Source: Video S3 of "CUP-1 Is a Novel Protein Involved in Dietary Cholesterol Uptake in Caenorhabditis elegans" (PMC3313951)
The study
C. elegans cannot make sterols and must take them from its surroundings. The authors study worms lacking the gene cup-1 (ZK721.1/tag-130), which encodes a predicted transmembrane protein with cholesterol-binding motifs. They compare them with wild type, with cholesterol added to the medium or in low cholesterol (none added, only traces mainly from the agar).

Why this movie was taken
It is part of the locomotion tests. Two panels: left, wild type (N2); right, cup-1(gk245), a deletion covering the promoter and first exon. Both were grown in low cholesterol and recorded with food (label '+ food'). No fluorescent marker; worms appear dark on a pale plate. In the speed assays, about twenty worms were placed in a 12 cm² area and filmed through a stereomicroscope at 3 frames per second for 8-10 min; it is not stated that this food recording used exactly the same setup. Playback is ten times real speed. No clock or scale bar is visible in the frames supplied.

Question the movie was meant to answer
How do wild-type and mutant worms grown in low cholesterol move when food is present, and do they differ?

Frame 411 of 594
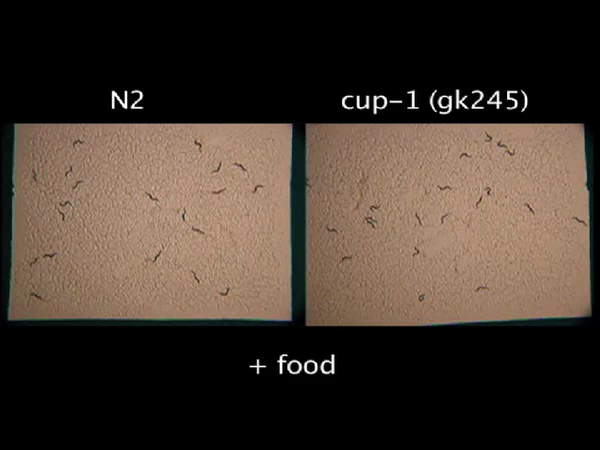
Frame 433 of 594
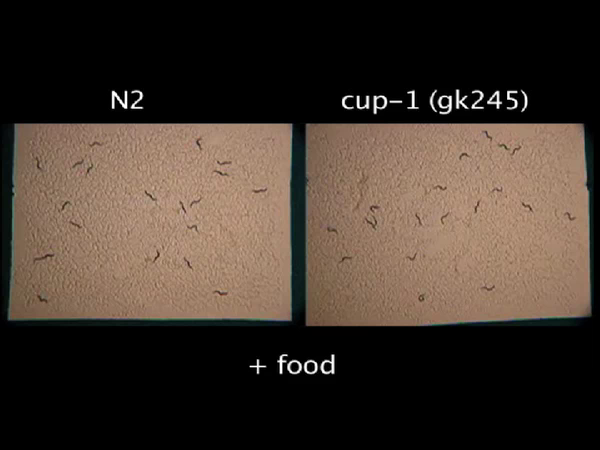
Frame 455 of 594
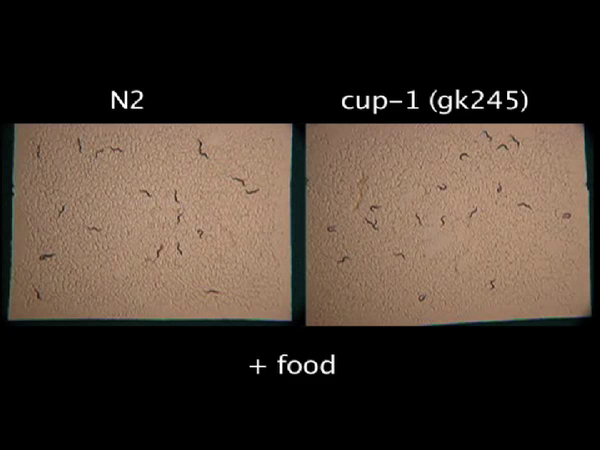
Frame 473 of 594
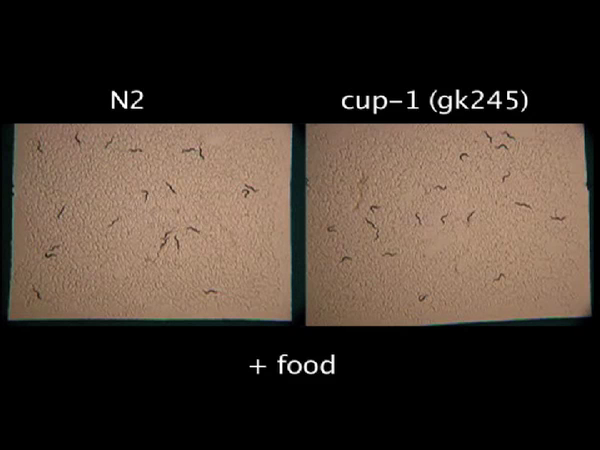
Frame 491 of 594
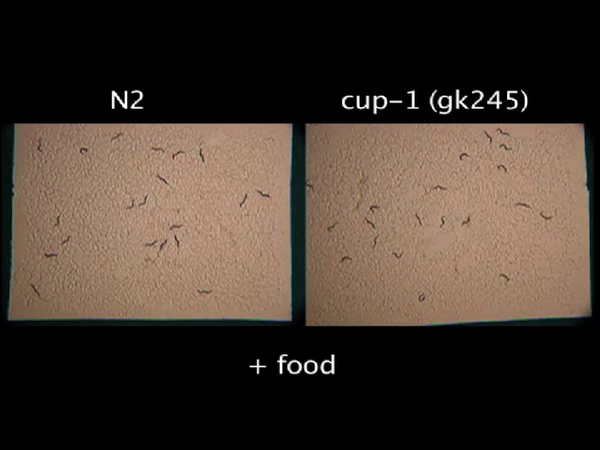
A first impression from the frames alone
One mutant holds a ring for a long time, loosens, re-closes and never leaves. Seen: this worm closes into a small ring that lasts for tens of frames, loosens to a hook around 473, draws mostly closed again by about 491, passes through looser S and hook shapes, and is much straighter near the end without travelling. Another mutant ring in the left-hand cluster is already closed when the supplied frames begin. Wild-type balls are brief. Known: an omega turn normally ends quickly in an exit run. Inference: turn termination, GABAergic relaxation of the bent side or proprioceptive feedback may be slow; illness, injury or a male-type curl are alternatives. Recurrence with intermediate opening argues against a fixed contracture.

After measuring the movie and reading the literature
Worms lacking cup-1 curl up more often
In three of three behaviour movies, one plate per strain in each, worms lacking the cholesterol-uptake gene cup-1 spent two to four times more of their time tightly curled than normal worms, with or without added cholesterol; the flagged worm is a slow, nearly stationary example, and the cause was not tested.

What cannot be tested comes first: there is one plate per strain and condition, no sex or dorsal-ventral information, no second allele or rescue, and no neural readout. Cause and mechanism are open.

The first reader saw a mutant that curls into a ring, loosens, re-closes and stays. That is correct for this one worm. It lies in a quiet S until about frame 361, is a ring at 433-455, a hook at 463-481, nearly closed at 486-498, and straightens slowly to the end. Its span falls twice to about half a body length while the centroid moves less than half a body length. Its bouts last 35 and 31 frames; the longest wild-type bout on that plate is 9.

Two corrections follow. It was already not travelling before it coiled, and 8 of 16 long mutant tracks on that plate also stay within 0.8 body length, so staying put is not a failed exit run. The other ring present at the start opens by about frame 240 and that worm leaves.

The wider finding is that in 3 of 3 locomotion movies cup-1 worms are compactly curled for more of the time: 3.4 against 0.8% on food, 8.0 against 2.8% off food with cholesterol, 4.1 against 1.8% off food in low cholesterol. It survives edge exclusion; without the focal worm and second ring the food movie is borderline, its interval touching zero. Loops of at least 8 frames occur 8, 7 and 0 times in mutants (S3, S1, S2) and never in wild type. One S1 coil was followed from an extended worm through the ring to re-opening. As S1 worms had cholesterol and equal body length, small size is not required.

Several measurements go against a strong version. In S1 nearly every long track of both strains curls at least once (10/11 and 9/10). Bout medians differ only in S1, not S2 or S3. A stricter threshold loses significance in S2 and S3. Wild type has a 23-frame ball in S1. Slowness can lengthen coils and inflate bout counts, though uniform slowing would not raise the share of time curled.

So more time curled is supported on these plates; slow uncoiling only for the focal worm and S1; GABAergic or proprioceptive causes not at all. The paper reports and plots only speed. Coiler mutants are well known. I found no coiling report for cup-1/chup-1, but the main behavioural database was not reachable. This is a new case of a known kind.

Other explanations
These are not mutually exclusive.
1. Focal worm is a dwelling, sluggish or ill animal slowly changing posture (about 60% for this one worm). For: motionless before the coil; 8 of 16 long mutant tracks do not travel. Against as a full account: curling is also raised in S1 and S2, where all long cup-1 tracks roam (span >=1.3 body lengths).
2. General slowness stretching ordinary turns (about 30% as whole explanation). For: S1 net speed is ~3 times lower, like the S1 bout-length ratio; slowing also makes bouts more likely to pass the 4-frame minimum, so the ~3-fold bout count is not proof of more turns. Against: uniform slowing would leave the share of time curled unchanged, yet it rises 2-4 fold. Turns per distance were not measured.
3. Plate, handling or transfer effect (about 20%). One plate per genotype per condition. Against: same direction in three recordings.
4. Background mutation in VC452 (about 25% for cause). No backcross/outcross hit in the paper; RNAi was reported for speed only.
5. Male curl (<5%): sex not resolvable, but curling involves many worms.
6. Segmentation artefact (<5% for the direction; some false bouts, e.g. edge or merged outlines, were seen in both strains in a check and edges were then excluded).

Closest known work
PMC3313951 (opened): same strain and movies; slow speed only. Left as new: the excess curling.
PMC4595081 (opened, passages; nearest for the behaviour): coil duration and frequency measured in coiler mutants such as egl-30(gf), unc-8(gf), unc-77/nca-1. Same kind of phenotype, different genes, severe coilers.
PMC5030097 (opened, passages): wild-type omega and delta turns; notes coiling in a variety of mutants, citing Yemini 2013; no cup-1 in passages read.
PMC7195545 (opened, passages): chup-1 gk245 and ok1073 in immunity; no locomotion or coiling passage returned.
PMC6062986 (abstract only): tyramine receptor in GABAergic neurons and deep bends; lead only.
PMC5714486 (abstract only): CHUP-1 does not transport dsRNA.
Yemini 2013 database: not found by the search, so unchecked; it could already contain this.

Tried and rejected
Span threshold 0.50: same direction but P 0.058 (S3) and 0.091 (S2). Hole score: clear in S1, P 0.11 in S2, P 0.049 in S3 after removing the two rings. Bout medians: no difference in S3 or S2. Share of long tracks that ever curl: no difference in S1. Claim that the bout count alone excludes slowness: dropped, because a minimum duration favours slow worms. Spliced or duplicated frames: none in the plate section. Head/tail, dorsal/ventral, sex: not resolvable. First crop off target; one script returned nothing. The 12 cm2 area was not used for calibration as it does not fit visible worm size.

